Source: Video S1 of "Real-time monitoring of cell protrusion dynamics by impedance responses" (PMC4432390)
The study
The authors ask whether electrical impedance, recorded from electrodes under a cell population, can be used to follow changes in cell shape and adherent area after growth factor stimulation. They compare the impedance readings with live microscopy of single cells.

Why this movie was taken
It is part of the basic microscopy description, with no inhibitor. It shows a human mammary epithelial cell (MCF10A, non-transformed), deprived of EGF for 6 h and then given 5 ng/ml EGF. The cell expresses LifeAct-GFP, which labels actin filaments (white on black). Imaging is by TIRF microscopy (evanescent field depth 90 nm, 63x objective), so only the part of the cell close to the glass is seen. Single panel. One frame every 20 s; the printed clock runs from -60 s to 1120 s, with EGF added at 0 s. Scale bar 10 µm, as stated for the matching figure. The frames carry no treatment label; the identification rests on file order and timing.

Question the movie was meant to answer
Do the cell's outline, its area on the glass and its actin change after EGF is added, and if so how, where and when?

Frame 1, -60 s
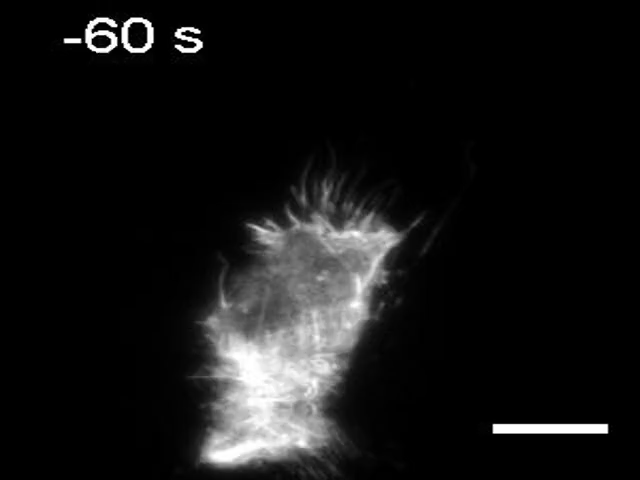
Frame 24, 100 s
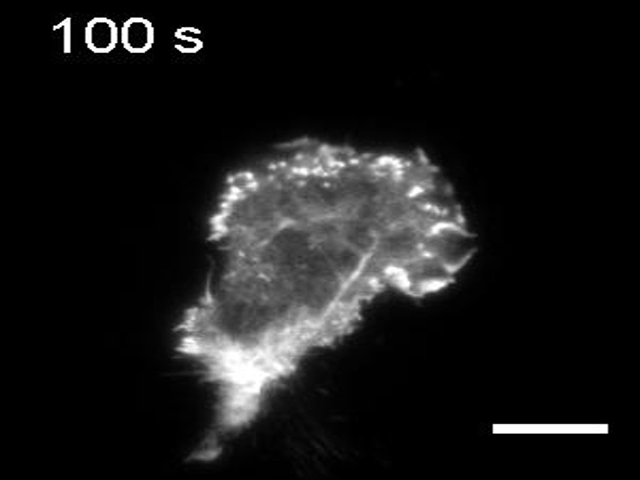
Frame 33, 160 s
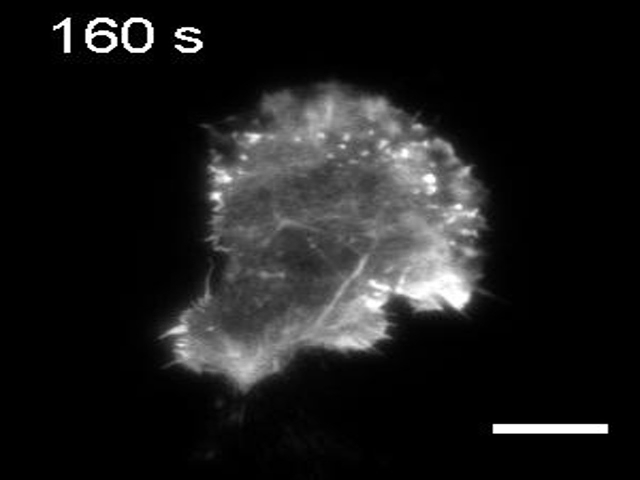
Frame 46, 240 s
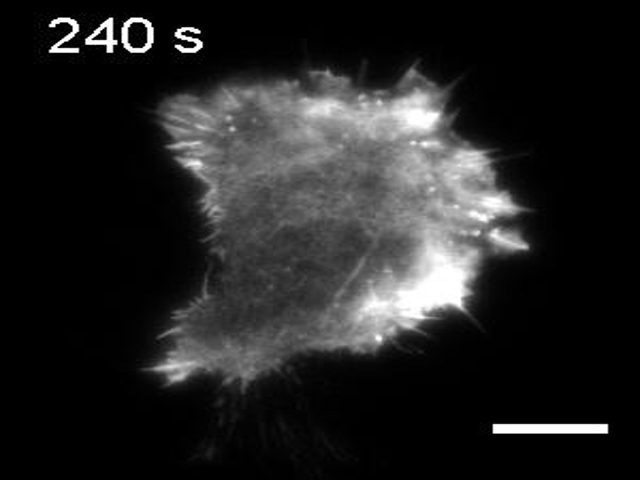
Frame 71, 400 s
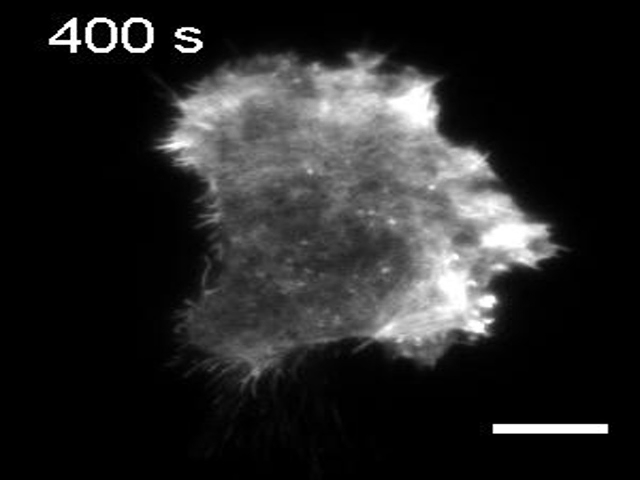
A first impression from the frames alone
The first protrusive burst ends about where the old actin processes ended, leaves a row of foci there, then a second burst goes beyond. Seen: at -60 s the fringe processes reach several micrometres beyond the cell body. The lamellipodium fills between them from 20-40 s, and by 80-100 s its margin lies roughly at the former tip line. The margin then advances only about 1 µm in 20 s, while bright LifeAct foci line up at or just behind it. By 120 s it breaks outward as separate lobes, leaving the foci in place. Faint specks on the glass along the neighbouring flank before EGF are also later covered. Known: withdrawing cells leave retraction fibres and adhesive remnants, and other spreading cells lay down rows of adhesions when the edge pauses. Inference: EGF may first let the cell reoccupy ground it recently held, using old fibres or matrix as a guide, and only then enter new ground. The notes describe foci and acceleration but not this match with the old fibre tips. It could be coincidence: one cell, 20 s sampling, and sideways spread where there were few fibres.

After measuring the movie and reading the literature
No clear pause at old fibre tips
After EGF the cell sheet fills in between its old thin actin fibres and leaves short-lived bright actin dots behind its edge, but once stage movement is corrected most of the edge does not slow where the old fibres ended, so this one cell gives no good evidence for a two-step 'old ground first, new ground second' advance.

Tests that came out against the idea, or cannot be run, come first. The decisive test, mapping the ground the cell held before EGF in many cells, cannot be run here. The test that could be run, whether the edge slows at the old fibre tips, is largely negative: 3 of 22 fringe columns slow within 0.75 µm of the medium pre-EGF tips (4 of 22 at a second edge threshold), and speed near the tip line is not unusual against 26 rolled lines. All of this is one cell, and neighbouring columns are not independent.

The raw movie misleads. The frame at EGF addition is out of focus and the field moves about 1 µm across it, as much as the match claimed, so frames were registered.

Part of the description is then seen. The sheet fills in between the fibres and passes their tips at roughly 60-100 s, foci trail about 2 µm behind the edge, and lobes push out by 120 s. Nine of 22 fringe columns slow and then speed up. In the right half, 7 of 11 do, mostly 1.3-2.3 µm beyond the medium tips.

The link to the tips is weak. Over the longest fibres 9 of 11 columns show no slowing and the mean speed climbs from 0.4 to 2.1 µm per 20 s; the 2 that slow do so at the tip, which counts for the idea. In a sector with few fibres 4 of 7 columns slow, none at the medium tips. By the brightest tips the edge is 0.29 µm per 20 s slower near the line, but 8 of 26 rolled lines are as low. Area rises steadily. Foci are as numerous left and right as in the fringe (22, 23, 22 at 100 s) and fade in about a minute.

An HGF cell is past its old tips in 13 of 13 rows. A CK-666 cell nearly stops, but past the brighter tips in 12 of 12 rows.

I read this as a lamellipodium accelerating with time, with local slowings, overrunning older fibres. Why it slows or accelerates, and whether foci are adhesions, is untested.

All six source figures and the supplement were opened; Fig. 1A shows this cell, but none treats edge position against fibre tips. The nearest paper I opened, PMC4167701, already describes lamellipodia overrunning filopodial adhesions and either pausing or continuing at their tips. Only the setting is new.

Limits: 20 s sampling, compressed video, tip position uncertain by about 1 µm, and fibre bases partly counted as sheet.

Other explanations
1) Old tips or old footprint act as a soft barrier, then breakout. For: 3-4 of 22 fringe columns slow at the medium tips, including both slowed columns over the longest fibres; the right half slows just past its tips. Against: 18-19 of 22 do not match, fibre-poor columns slow as often, rolled-line test null, HGF past tips in 13 of 13 rows; glass was coated with fibronectin. The decisive test (a pre-EGF record of the footprint, many cells) cannot be run. Probability 0.08.
2) Local pause and restart of the lamellipodium with foci assembling, unrelated to the tips. For: slowing in the right and left sectors at similar times, foci most numerous at 80-120 s. Against: 9 of 11 columns over the longest fibres do not slow. Probability 0.15; overlaps with the best explanation.
3) Fibre bases counted as sheet make early speed too low in x=295-345, which could exaggerate the acceleration or hide a pause. Not excluded.
4) Stage shift and defocus as the whole cause. Rejected: they affect the raw overlay, but the 40-160 s kinetics have only 2-3 px residual drift.

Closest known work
PMC4167701 (passages opened), nearest: in spreading fibroblasts the lamellipodium advances over filopodial adhesions and, at their distal tips, either pauses or continues fast. Same: sheet overrunning fibres, pause optional. Differs: β3-integrin label, fresh spreading, no EGF, fibres not known to be old. What is left as new here is only a new setting (EGF-stimulated MCF10A), one cell, without a match to the tips.
PMC8257581 (passages opened): MDCK cells leave lasting footprints, favour visited ground and reverse at its edge. Same idea as the proposed interpretation; differs in scale (hours, up to hundreds of µm) and whole-cell tracks.
Abstract openings only: PMC2535565 (nascent adhesions and actin flow), PMC7614879 (retraction fibres as memory of interphase shape), PMC4072770 (Arp2/3 inhibition in MCF10A).

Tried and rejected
Unregistered radial analysis: dropped because of the stage shift; two rays hit the printed clock. Whole-frame phase correlation fails after 100 s; replaced by landmarks. The first rolled-line test averaged frames at 20 and 40 s into the tip map, so in fibre-poor columns its 'tips' were partly the moving edge; its tip distances and its edge-tip correlations after EGF are withdrawn, and the test was rerun with pre-EGF frames only. A check is still used for the foci counts, their distance to the edge and their fading, and for the edge-tip likeness at -20 s (r about 0.6-0.8; its tip map has the same flaw). HGF row 290 failed segmentation at 100-160 s, so those means are not used. Columns beyond x=435 partly failed and are not used for fringe claims. The CK-666 near-halt shows the edge measure can detect a stop. The flank-speck claim was only viewed.

